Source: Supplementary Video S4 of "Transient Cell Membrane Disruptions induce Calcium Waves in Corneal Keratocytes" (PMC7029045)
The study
The authors use a multiphoton laser to make a small transient tear in the plasma membrane of one corneal stromal cell (keratocyte), in human and mouse cultures and in human corneal tissue, and record calcium in that cell and its neighbours under different media and drugs.

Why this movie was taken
It is one of the conditions used to examine where the calcium comes from. Primary human corneal stromal cells in culture are loaded with the calcium dye Cal-520-AM (green, brighter when calcium rises). They are in calcium-free medium (K-SFM) with ryanodine (50 µM, 1 h), used to block release of calcium from internal stores. The circle marks the laser target on the source cell; the targeted region was 9 µm across and received a single 820 nm pulse. Single panel, 20x objective, 1 scan per second, 50 scans (about 50 s). No clock or scale bar is printed, and the exact frame of the pulse is not stated.

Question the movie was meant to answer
With no calcium in the medium and store release blocked, does calcium change in the wounded cell or its neighbours, and if so where and when?

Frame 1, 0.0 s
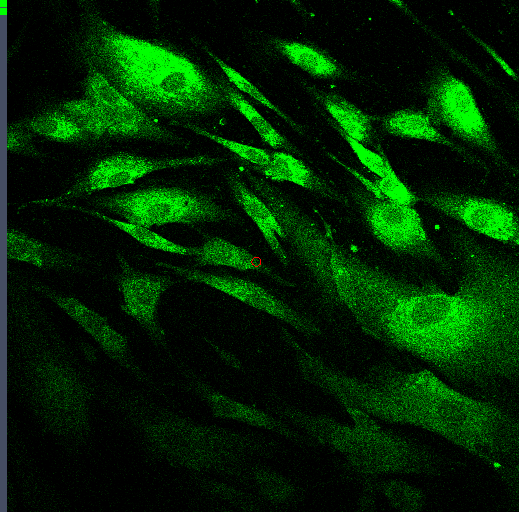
These are human corneal stromal cells, the spindle-shaped and spread fibroblast-like cells that maintain the cornea's collagen matrix. Resting cells keep cytosolic calcium near 100 nM by pumping it out across the plasma membrane and into the endoplasmic reticulum. Normally, a membrane tear lets calcium rush in down a steep gradient, and store release through ryanodine and IP3 receptors can amplify it; in many cell types this rise drives resealing. Neighbours can be recruited through gap junctions or by ATP released from the wounded cell. Here the inward gradient should be greatly reduced, though no chelator is mentioned and trace calcium may remain. Ryanodine should block its receptors, although IP3 receptors are not its direct target. Any rise would therefore point to a remaining source, such as IP3-gated stores, mitochondria, incomplete block or residual entry.

The cells appear to be at rest before the pulse. The source cell has a modest, fairly even Cal-520 signal, with no hotspot or dye loss where the target sits at its tapered end, and the cells around it show no graded pattern centred on it. Brightness differs widely between cells, but Cal-520 is a single-wavelength dye, so uneven loading and cell thickness could explain this as well as calcium. Each cell must be compared with its own baseline. Several nuclei stand out as dimmer ovals within intact-looking cell bodies.

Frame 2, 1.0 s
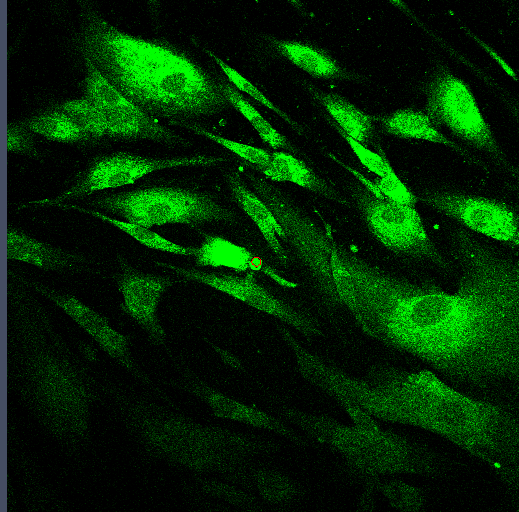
The source cell has been wounded, and its cytosolic calcium has risen sharply despite the calcium-free medium and ryanodine. Within one scan its Cal-520 signal more than doubles and saturates in the half nearer the wound, while the margin farthest from it has barely begun to brighten. A thin process beyond the target, barely visible before, also lights up, so the target probably lies at the neck of this process rather than at the cell's end.

This wound-to-far-end gradient fits calcium spreading from the tear by diffusion, with or without help from release along the way. Trace calcium in the medium, IP3-gated release, calcium from torn ER or mitochondria, or incomplete ryanodine block could each supply it.

A rounded body has appeared at the target, probably a membrane bleb, though a laser-induced bubble is possible. A faint stub of signal also appears between the wound and the elongated cell alongside. That cell brightens by about 15% in the stretch closest to the wound and not toward its far end. The change is small, but cells farther away do not show it, so it may be a weak local calcium rise or spilled contents lying over the cell. No neighbour shows a rise comparable to the source cell's.

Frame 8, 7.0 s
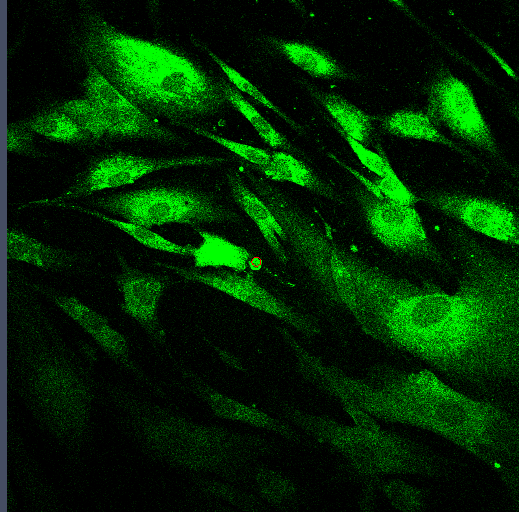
The calcium rise finishes spreading through the source cell, and the wound-facing end is already the first to dim. The margin farthest from the target fills over the next three to four seconds, and the cell's corner extension lights up with it. This gradual wound-to-far-end fill leaves room for diffusion of calcium and dye, though it does not exclude IP3-gated release. The end beside the wound peaks within a second or two and loses about a third of its Cal-520 signal by 7 s, while the middle stays saturated. Dye or calcium leaving through an open tear would start there; that end is also thinner, so it would drop out of saturation first in any case.

The distal process dims and narrows from about 2 s and is a row of beads by 4 s. It was probably severed, losing dye or cytoplasm from its tiny volume; calcium-driven cytoskeletal breakdown could also bead it. The rounded body at the target persists.

The elongated neighbour keeps its small early rise, now about 20–25% above its starting level nearest the wound and little changed at its far end. This is steady, weak and local, so it is at most a subthreshold calcium signal. Other neighbours, including those touching the source cell, stay flat.

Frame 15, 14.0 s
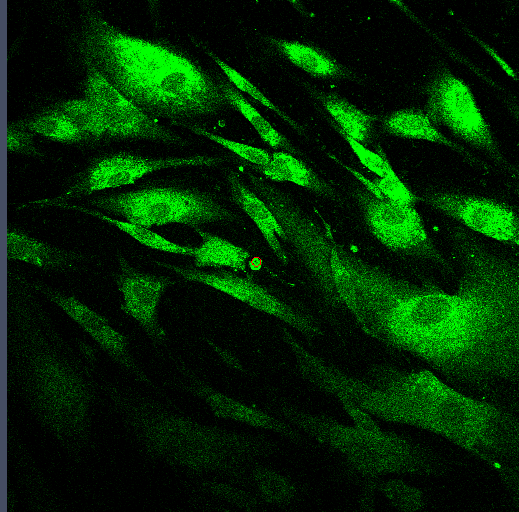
The wounded cell is now losing its calcium signal. The fade, which began at the wound-facing end, reaches the whole body: only the thick middle is still largely saturated at 9 s, and by 14 s the body is grainy, about as bright as nearby cells but still well above its own starting level.

Calcium clearance could explain this: ryanodine does not block SERCA or the plasma membrane pumps, and calcium-free medium would limit any resupply. Dye escaping through an unsealed tear could give the same fade, and the early dimming near the wound fits that, though thinness alone could too. In Dictyostelium, laser pores fail to close without external calcium (PMC5964096), so a long-lived tear is plausible here. A fall well below the starting level would favour leakage; so far the cell shows neither resealing nor failure to reseal.

The rounded body stays bright while the cell dims, with a dark gap between them, so it probably no longer exchanges freely with the cytosol. Small bright bodies emerge along the source cell's lower margin at about 7–9 s and hold their signal too, perhaps shed membrane or trapped dye. The severed process remains as faint beads.

The elongated neighbour keeps its weak rise even as the source cell fades, so scattered light from the source cell does not explain it. Other neighbours stay near baseline.

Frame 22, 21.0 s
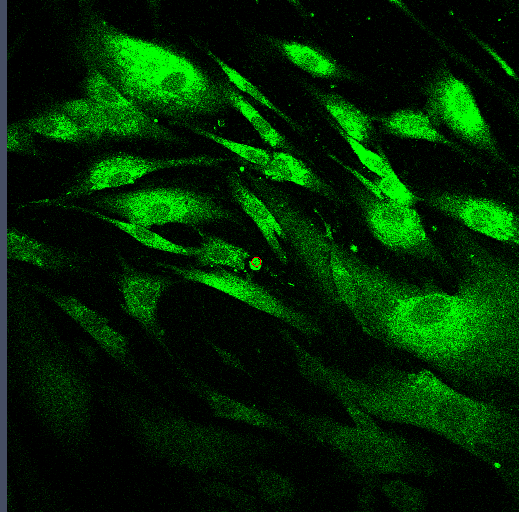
The elongated cell alongside the source cell now begins a delayed, much larger calcium rise. Its Cal-520 signal climbs gradually from about 18 s and by 21 s is some 30–60% above its level a few seconds earlier, in the stretch lying beside the source cell's nuclear half, while its far half stays flat. This start lies roughly 30 µm from the laser target, not at the stretch nearest the wound, which made only the small early step. Contact along the source cell's body, or a locally sensitive part of the neighbour, may therefore matter more than distance from the tear.

Wound-released ATP acting through P2Y receptors and IP3-gated stores could explain this, since ryanodine does not directly block that route; gap-junction transfer is also possible. The lag and restriction to one cell argue against a broad wave so far.

The source cell keeps dimming, more slowly after 18 s, and its nucleus emerges as a darker oval. Its corner extension thins to a strand, suggesting slight retraction, although dimming could hide thin cytoplasm. By 21 s it is back near its starting brightness, so calcium clearance and dye leakage still both fit. The rounded body stays bright, supporting its isolation from the fading cytosol.

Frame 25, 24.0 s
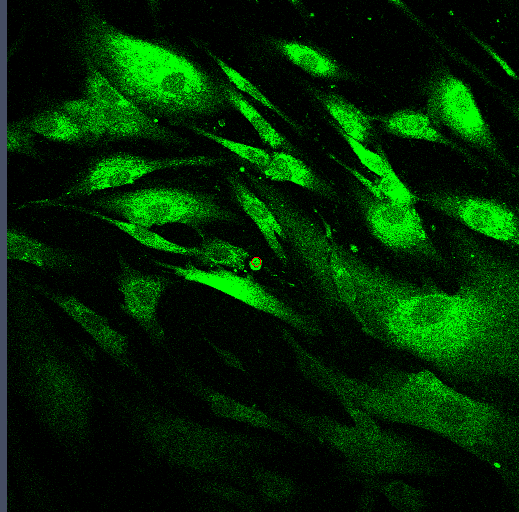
The responding neighbour's calcium rise accelerates and spreads both ways from where it began. The starting stretch, beside the source cell's nuclear half, climbs to saturation by about 23 s. Thinner parts of the near taper rise to three to four times their earlier Cal-520 level by 24 s, and the stretch closest to the wound joins over 22–24 s. The far half is still close to its resting level. A slow ramp at one place followed by steep upstrokes on either side suits IP3 receptors, whose opening is promoted by calcium itself, so this cell is probably releasing its own stores. Incomplete ryanodine block or residual calcium entry remain possible.

The source cell is now dimmer than this neighbour, and has slipped below its own starting level. That makes passive calcium flow through gap junctions harder to sustain as the driver, although dye loss could hide high calcium there. IP3 passing through junctions, or ATP acting from outside, still fits.

The source cell fades only slightly further, and its rounded body persists. Other neighbours stay near baseline, so the response remains confined to one cell.

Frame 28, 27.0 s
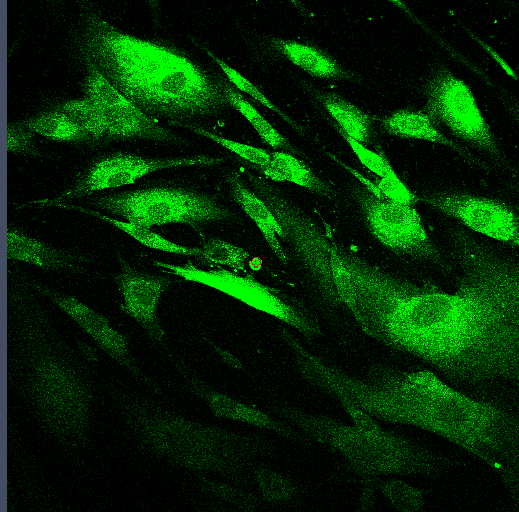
The responding neighbour's calcium rise now travels along the cell as a front. The front advances steadily toward the far end at about 9–10 µm/s, taking the 9 µm target circle as the scale, and runs at a similar speed along the near taper, where thin processes brighten. At 25 s the far taper is still within about 20% of its own resting level while the middle is saturated, and by 27 s its nearer part has doubled. A uniform rise, reaching saturation later in thin regions, would have lifted that taper in proportion from the start, so this is a true travelling front. Its near-constant speed suits IP3 receptors recruiting stores along the cell, because diffusion alone would slow with distance. In other work, calcium waves run at 5–14 µm/s in activating eggs and 15–40 µm/s in other cells (PMC4300085), so this one is slow for a somatic cell. Saturation still hides whether the middle has peaked.

The source cell dims only slightly and stays grainy, with a dark nucleus and a still-visible outline. Its low signal fits calcium clearance, dye loss or both. The rounded body remains bright.

Other nearby cells hold near baseline, including those as close to the wound. If ATP is the messenger, it is probably too dilute, or these cells less sensitive; selective coupling could also explain the single responder.

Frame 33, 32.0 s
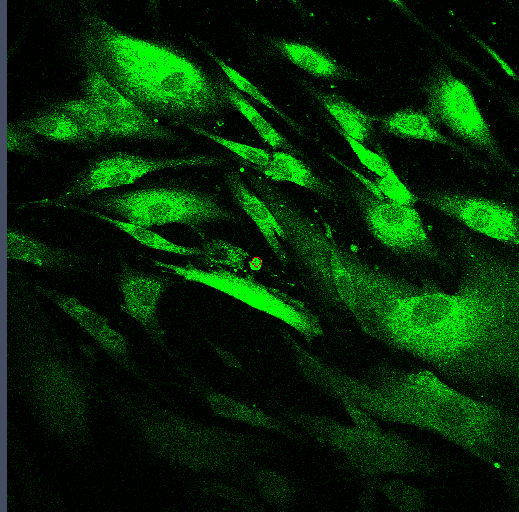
The responding neighbour's calcium wave now reaches its far tip, while the near taper has begun to recover. The front keeps its earlier pace and half-fills the tip at about 30–31 s, revealing a splayed end and fine strands along that side that were previously too dim to see; the tip is still climbing at 32 s. The near taper, by contrast, peaks at about 26–29 s and is already falling. Both ends are thin and far from fully saturated, so one falls while the other rises: recovery follows the wave, as expected if IP3-driven release is brief at each place and SERCA and plasma membrane pumps then clear the calcium. The thick middle still hides its exact peak, but its saturated area starts to shrink at about 30–31 s.

The source cell fades a little further, leaving a weak, granular signal around its dark nucleus. It is now clearly below its starting brightness, which favours some loss of cytosolic dye, leaving some trapped in organelles, since pumps would not usually push calcium far below rest. The rounded body remains bright.

No second neighbour responds, so the first responder has not visibly relayed the signal, even at its newly recruited far end.

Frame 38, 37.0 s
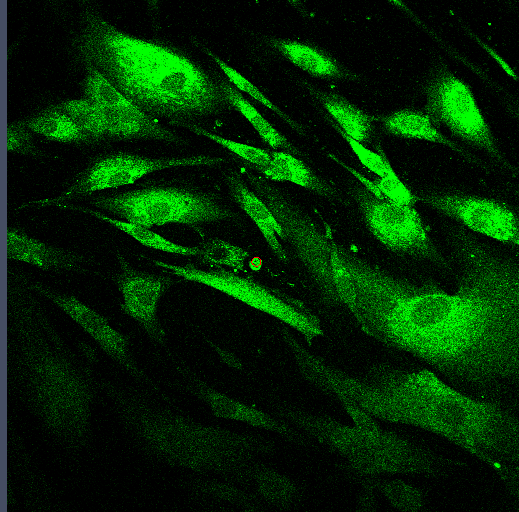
The responding neighbour is now clearing its calcium, so this is a transient rather than a sustained overload. Cal-520 saturation retreats through the midportion from about 33 s, and by 37 s most of the body is grainy and graded, though still bright. The taper where saturation came early has faded most, while the thin, splayed far tip holds its signal. Thickness alone would make that tip fade before the middle, so this order favours a release wave followed by recovery in the same direction.

This cell shows no sign of a tear, so its decline is probably pumping into the ER by SERCA and out across the plasma membrane rather than dye loss. Such clearance therefore seems to work under ryanodine and could also have contributed to the source cell's fade.

The source cell has nearly levelled off, with weak granular signal around its dark nucleus, perhaps dye held in organelles. The rounded body persists, and no other neighbour responds.

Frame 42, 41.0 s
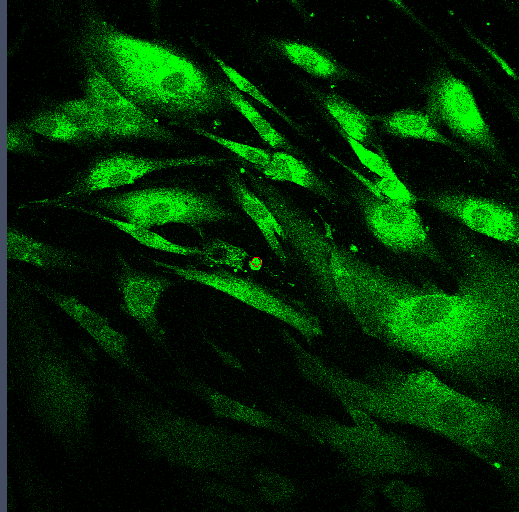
The responding neighbour continues to clear calcium along its whole length, with no second rise so far. Its Cal-520 signal falls steadily from 37 to 41 s. Raw brightness is greatest in the thick midportion, but compared with its own level before the rise the midportion is nearly back to rest, the near taper has lost about three-quarters of its rise, and the thin far tip is still about twice its resting level or more. Recovery therefore follows the wave, last recruited and last to clear, and thickness does not explain it. Stretches that never fully saturated each spend about 11 s above half of their rise, which suggests a similar pulse of release and pumping at each place. SERCA and plasma membrane pumps probably now outpace release as IP3 receptors close or stores run down.

The neighbour dims with smooth, even cytosolic signal, whereas the source cell stays weak and granular around its dark nucleus and barely changes. This contrast favours some cytosolic dye loss in the wounded cell, with the remainder perhaps in organelles, rather than calcium clearance alone; it does not show when or whether the tear resealed. The rounded body persists, and no other neighbour responds.

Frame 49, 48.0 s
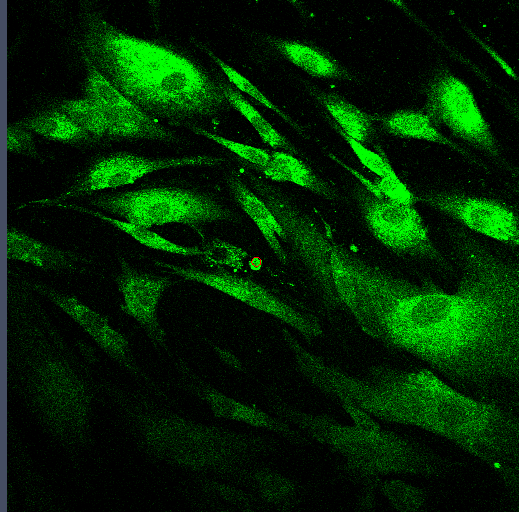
The responding neighbour is settling toward rest. Its Cal-520 signal falls more slowly than before 41 s; the midportion and the stretch nearest the wound are back at their level before the large rise, while the splayed tip remains about a third to a half above its own. Slowing is expected as SERCA and plasma membrane pumps bring calcium down toward their working range. No second rise follows, so this cell has produced one transient rather than oscillations.

The source cell barely changes, holding a weak, granular signal around a dark nucleus, strongest on the side facing the wound and about a third below its starting level. Its cytosol began evenly labelled, so this stable pattern strengthens the case for dye escaping through a tear that stayed open for some time, with dye left in mitochondria or other organelles. Resealing remains unproven. The rounded body and the small bright bodies along the cell's lower margin stay bright and separate.

No other neighbour shows a transient. So calcium still rose in the wounded cell, and one neighbour followed with a small local step at once and a large rise from about 18 s. IP3-gated stores are the likeliest source in the neighbour, but incomplete block or residual external calcium is not excluded.

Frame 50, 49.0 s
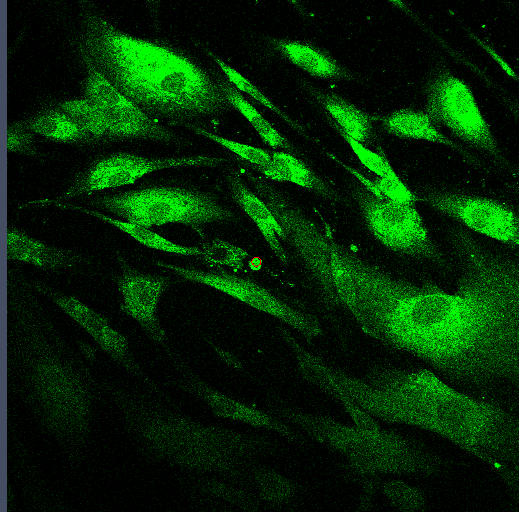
The system has not visibly changed in this last second. The responding neighbour holds its smooth, graded Cal-520 signal, still strongest in its midportion, so clearance by SERCA and the plasma membrane pumps is now too slow to see between scans. Its body is back near rest but its far tip is not quite, and recording stops before a later second transient can be judged.

The source cell keeps only weak, granular signal around its dark nucleus. The grain shifts from scan to scan in every cell, so its changing texture is not reorganisation. Dye left in ER or mitochondria after cytosolic loss still fits, and resealing remains untested. The rounded body stays bright and separate.

The large spread cell beyond the severed process and the other neighbours show no change beyond scan-to-scan flicker, so only one neighbour produced a visible transient within the recording.

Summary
Corneal stromal cells hold cytosolic calcium low by pumping it into the ER and out of the cell, so a membrane tear or store release can raise it quickly. Between 0 and 1 s the laser wounds the source cell, and Cal-520 saturates in the half nearer the wound, reaching the far margin over the next three to four seconds. The process beyond the wound dims from about 2 s and is beaded by 4 s, probably severed. The source signal fades from about 5–6 s, wound-facing end first, crosses its starting level at about 22 s and ends about a third below it, granular around a dark nucleus, which favours some dye loss. One elongated neighbour alongside makes a small early step (about 20–25% near the wound by 7 s), then a large rise from about 18 s that starts beside the source cell's nuclear half, roughly 30 µm from the target. It spreads both ways at about 9–10 µm/s, reaches the far tip at about 30–31 s, and clears in the same order, near taper first and far tip last. The body is back near its earlier level by 49 s. IP3-gated release followed by SERCA and plasma membrane pumping is the likeliest explanation. No other neighbour makes a transient; the outer flank of the spread cell on the source cell's opposite side brightens slowly by about 15–20%, which could be weak calcium, spreading or focus.

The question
Yes: calcium still changes in both places. The wounded cell rises within one scan (1 s). One adjacent neighbour makes its main rise from about 18 s, saturated through much of its body at about 24–33 s; compare 0, 14, 27 and 37 s. The movie answers whether, where and when clearly for this one wound, but the source of the calcium only partly. Ryanodine does not directly block IP3 receptors, its block is not verified here, and residual calcium in the medium cannot be excluded. Single companion recordings from the same study help. In calcium-free medium without ryanodine, the source cell and two neighbours respond, one after the other, the first peaking at about 15–18 s. With thapsigargin, which empties the ER, the source cell still rises but no neighbour does. With BAPTA-AM nothing rises. So the neighbour's rise probably needs ER stores while the source cell's does not depend on them alone, and ryanodine leaves spread to a neighbour possible. One recording each cannot say how much ryanodine reduces or delays it. Saturation hides peak sizes.

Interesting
1. Only one neighbour makes a transient, although others lie as close to the source cell, and its main rise starts away from the point nearest the wound. It may be selectively coupled or more sensitive to ATP. The selectivity is clear here, but its cause is uncertain. Apyrase, P2Y antagonists and gap-junction blockers, with repeated wounds, could separate these routes.

2. The neighbour's rise ramps slowly at one place, then runs as a front of nearly constant speed while the far taper is still close to its own baseline. This excludes a uniform rise distorted by thickness and saturation, and suggests regenerative IP3-driven release. The speed is slow beside the 15–40 µm/s reported for most non-egg cells (PMC4300085). IP3-receptor inhibition with a lower-gain or ratiometric dye would test it.

3. A bright rounded body persists at the wound while the cytosol fades, and small bright bodies stand out along the source cell's lower margin from about 7–9 s to the end. They could be sealed blebs or shed membrane that retain dye, possibly part of an attempted repair. I am fairly sure the large body is isolated, but a laser-induced bubble is possible, and resealing is unproven. The source cell also falls well below its starting level under thapsigargin, so SERCA is not needed for that fade, which again favours dye loss. A membrane dye, photobleaching recovery and late addition of propidium iodide would test identity, isolation and resealing.

